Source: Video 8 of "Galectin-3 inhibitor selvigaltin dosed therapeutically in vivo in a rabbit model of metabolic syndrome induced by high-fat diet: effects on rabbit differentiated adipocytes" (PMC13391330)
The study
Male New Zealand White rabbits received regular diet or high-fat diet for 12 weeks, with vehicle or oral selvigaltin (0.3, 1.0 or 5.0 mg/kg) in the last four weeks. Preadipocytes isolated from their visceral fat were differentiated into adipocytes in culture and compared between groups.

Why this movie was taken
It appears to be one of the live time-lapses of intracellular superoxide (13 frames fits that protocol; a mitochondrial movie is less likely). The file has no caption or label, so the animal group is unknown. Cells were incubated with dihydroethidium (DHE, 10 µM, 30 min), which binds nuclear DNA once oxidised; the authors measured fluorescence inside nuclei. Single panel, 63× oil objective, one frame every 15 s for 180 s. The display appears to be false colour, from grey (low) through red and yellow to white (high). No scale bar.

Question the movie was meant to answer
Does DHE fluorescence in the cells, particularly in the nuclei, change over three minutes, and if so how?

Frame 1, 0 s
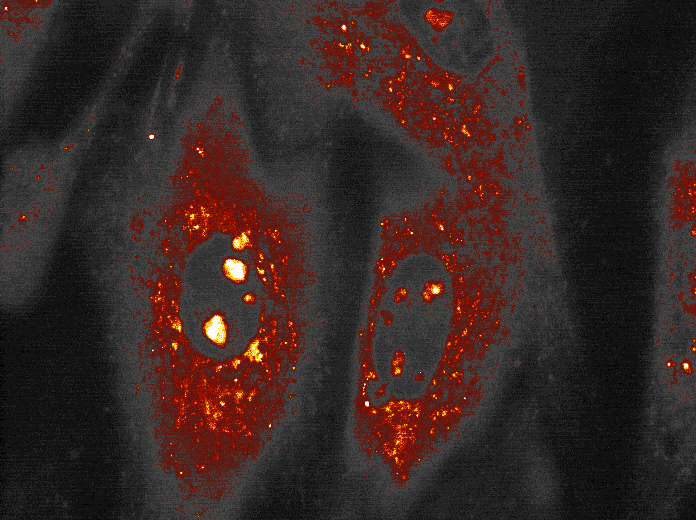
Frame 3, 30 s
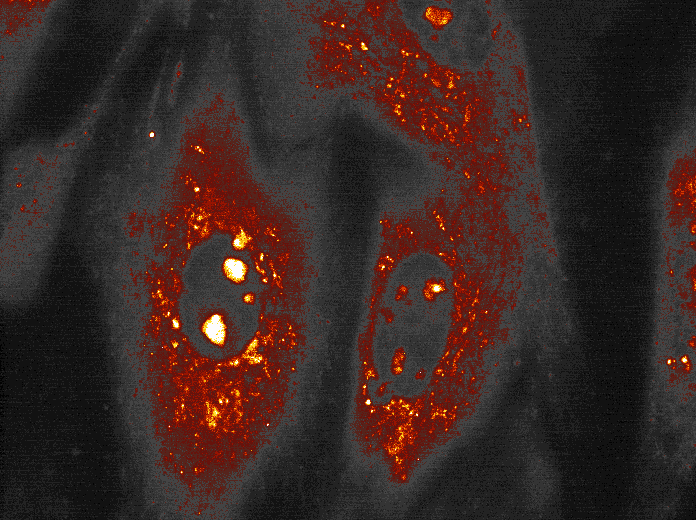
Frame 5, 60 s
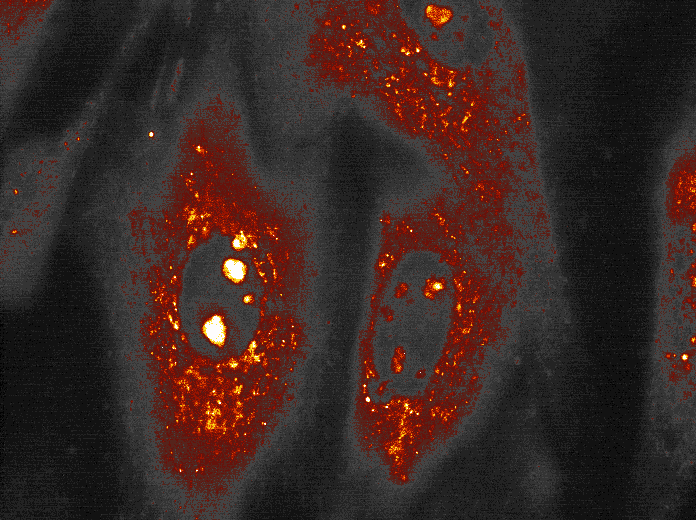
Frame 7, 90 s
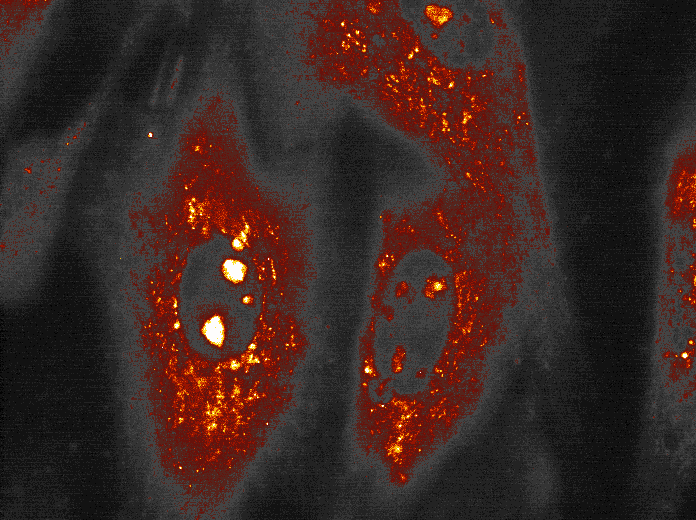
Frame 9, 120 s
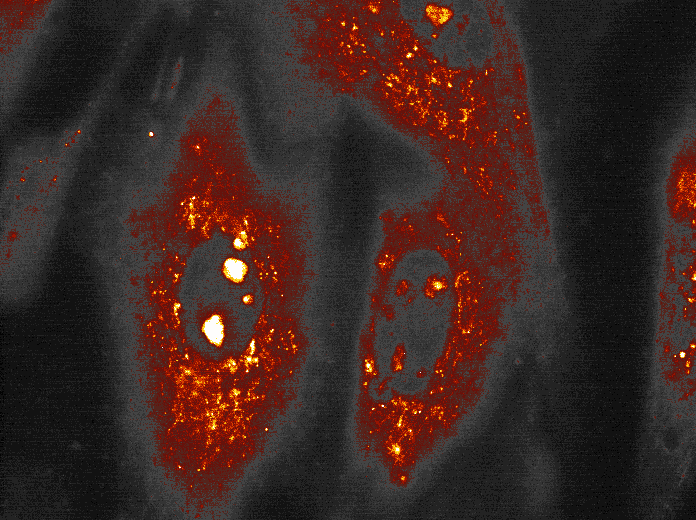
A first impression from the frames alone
Nuclear DHE product sits in a few nucleolus-like bodies, while the nucleoplasm stays dimmer than the cytoplasm. The study reads superoxide as fluorescence inside nuclei, on the basis that oxidised DHE binds nuclear DNA. Here every nucleus is a dim area with sharp edges, and a few discrete bodies carry nearly all its signal. Oxidised products also bind RNA, so a whole-nucleus mean would depend heavily on nucleolar size, RNA content and how many nucleoli lie in focus. A diet or drug that changes nucleolar activity could then look like a change in superoxide. That the bodies are nucleoli is inferred from their number, shape and position.

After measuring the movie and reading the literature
Superoxide dye lights nucleolus-like bodies inside nuclei
In these living fat-cell precursors the superoxide dye is brightest, within the nucleus, in a few compact bodies that are probably nucleoli, as expected for a dye that also binds RNA, but the bodies usually hold under half of the displayed nuclear signal and their size does not explain how that signal changes over three minutes.

The tests that would identify the bodies (nucleolar marker, DNA stain, RNase) and test the group effect (raw data by compartment, HPLC) cannot be run on these display movies. What follows is limited accordingly.

Seen: the authors treat DHE as a nuclear DNA label, but the dye is not spread evenly. In Video 8, 3 of 3 nuclei are dim ovals with a few compact bright bodies in 13 of 13 frames. Across five DHE movies, 12 of 12 measured nuclei have them; the MitoTracker movie does not. Nucleoplasm is dimmer than perinuclear cytoplasm in 10 of 12 nuclei; two regular-diet nuclei go the other way.

Overstated: the bodies do not carry nearly all the displayed nuclear signal. Their share passes one half in only 4, 1 or 0 of 12 nuclei, by threshold. Clipping and out-of-focus cytoplasm could hide a larger true share.

Inferred: the bodies are nucleoli, because oxidised DHE products bind double-stranded RNA as well as DNA (PMC6278870) and a relative, dimidium, overlaps fibrillarin. Chromatin clumps are the main alternative. The source's Fig. 6A shows the bodies in all groups; I found no mention of nucleoli in the text.

Does this undermine the superoxide reading? The tests I could run point against it. Whole-nucleus change over 180 s follows the nucleoplasm (rho 0.97, partly built in because nucleoplasm is most of the area) and not body area (-0.12 to -0.20); the starting nucleus-to-cytoplasm ratio is only weakly related to body area (0.22-0.30). A percentage change also cancels static nucleolar size. Bodies and nucleoplasm move in opposite directions in only 1-3 of 12 nuclei.

Even those may be focus. Video 8 loses sharpness (to 0.73) as nucleoplasm rises; Video 6 gains it (to 1.27) as nucleoplasm falls. But the other three movies show the opposite correlation, and matched lateral blur changes nucleoplasm by under 1%. Focus in z, light-driven oxidation and redistribution stay open.

Also noted: Fig. 6B means are all negative while the text describes an increase, and Videos 8, 9 and 10 rise where their groups' means fall. One display field per group cannot test the raw result.

Verdict: a real, repeated pattern expected from known dye chemistry. It is a fair caution to measure compartments separately, but the evidence here does not show that nucleoli distort the published comparison. Decisive test: raw z-stacks with nucleolar marker, DNA stain and RNase.

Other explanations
1. Display clipping or false colour creates the bodies: about 3%. Bodies appear in continuous-palette movies and exceed nucleoplasm in index and red.
2. Condensed chromatin/chromocentres: about 6%. Fits DNA binding; few, large, rounded bodies fit nucleoli better. Not excluded without DNA or RNase test.
3. Granules over or under the nucleus: about 1% for main bodies (inside the outline for 13 frames), likely for some small edge spots.
4. Time changes come from focus drift rather than dye movement: about 50%, cause untested. For: Video 8 sharpness 0.73 with nucleoplasm rising; Video 6 sharpness 1.27 with nucleoplasm falling (rho -0.51 to -0.91, 4 of 4 nuclei). Against: in Videos 7, 9 and 10 rho is positive (0.20-0.65, 5 of 5 nuclei); a lateral blur matching the sharpness loss changes nucleoplasm <1%, and only 8-px blur gives +10 to +22%; whole-frame brightness rises 6.4% in Video 8 and 5.7% in Video 10. In Video 6, one nucleus lost body signal (-4 to -10%) while two gained, so sharpening alone does not fit. A z shift, light-driven oxidation and dye redistribution remain open.
5. Nucleoplasm looks very dim because cytoplasm is bright in Video 8: supported; ratio 0.50-0.66 there against 0.69-1.18 elsewhere.

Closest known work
Nearest: PMC6278870 (MitoNeoD, passages opened). Same: oxidised hydroethidine products intercalate into DNA and double-stranded RNA, so brightness follows nucleic acid, not only superoxide. Differs: nucleoli not named in the passages read. Left as new: only the count here, in rabbit visceral adipocyte-lineage cells, of bodies in 12 of 12 nuclei.
PMC12781915 (passages opened): dimidium, an ethidium relative, stains nucleoplasm and fibrillarin-marked nucleolus in living plant cells; cites Stockert 1974 on ethidium in living cells (not opened). Differs: plants, no superoxide assay.
PMC4038480 (passages opened): DHE read from muscle-fibre nuclei; considers displacement from DNA as a cause of signal decline; no nucleolar split in passages read.
PMC2247196, PMC4273281, PMC4164275, PMC7596101: passages opened; probe uptake, binding or chemistry, no nucleolar result found. Ten searches of titles and abstracts found no open paper separating DHE signal into nucleolus and nucleoplasm; full texts and closed papers were not covered.

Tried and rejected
'Nearly all signal in the bodies': rejected (share >0.5 in 0-4 of 12). Body area driving whole-nucleus change: not supported (rho -0.12 to -0.20). Opposite compartment changes as a general rule: rejected (1-3 of 12). My earlier statement that nucleoplasm was dimmer in only 5 of 9 other nuclei: corrected to 7 of 9, because the first threshold failed in Video 7 and body glow raised one Video 6 value. Lateral blur as a full account of the rise: rejected. First script failed on a print format. Ten literature searches found no direct DHE-nucleolus paper.

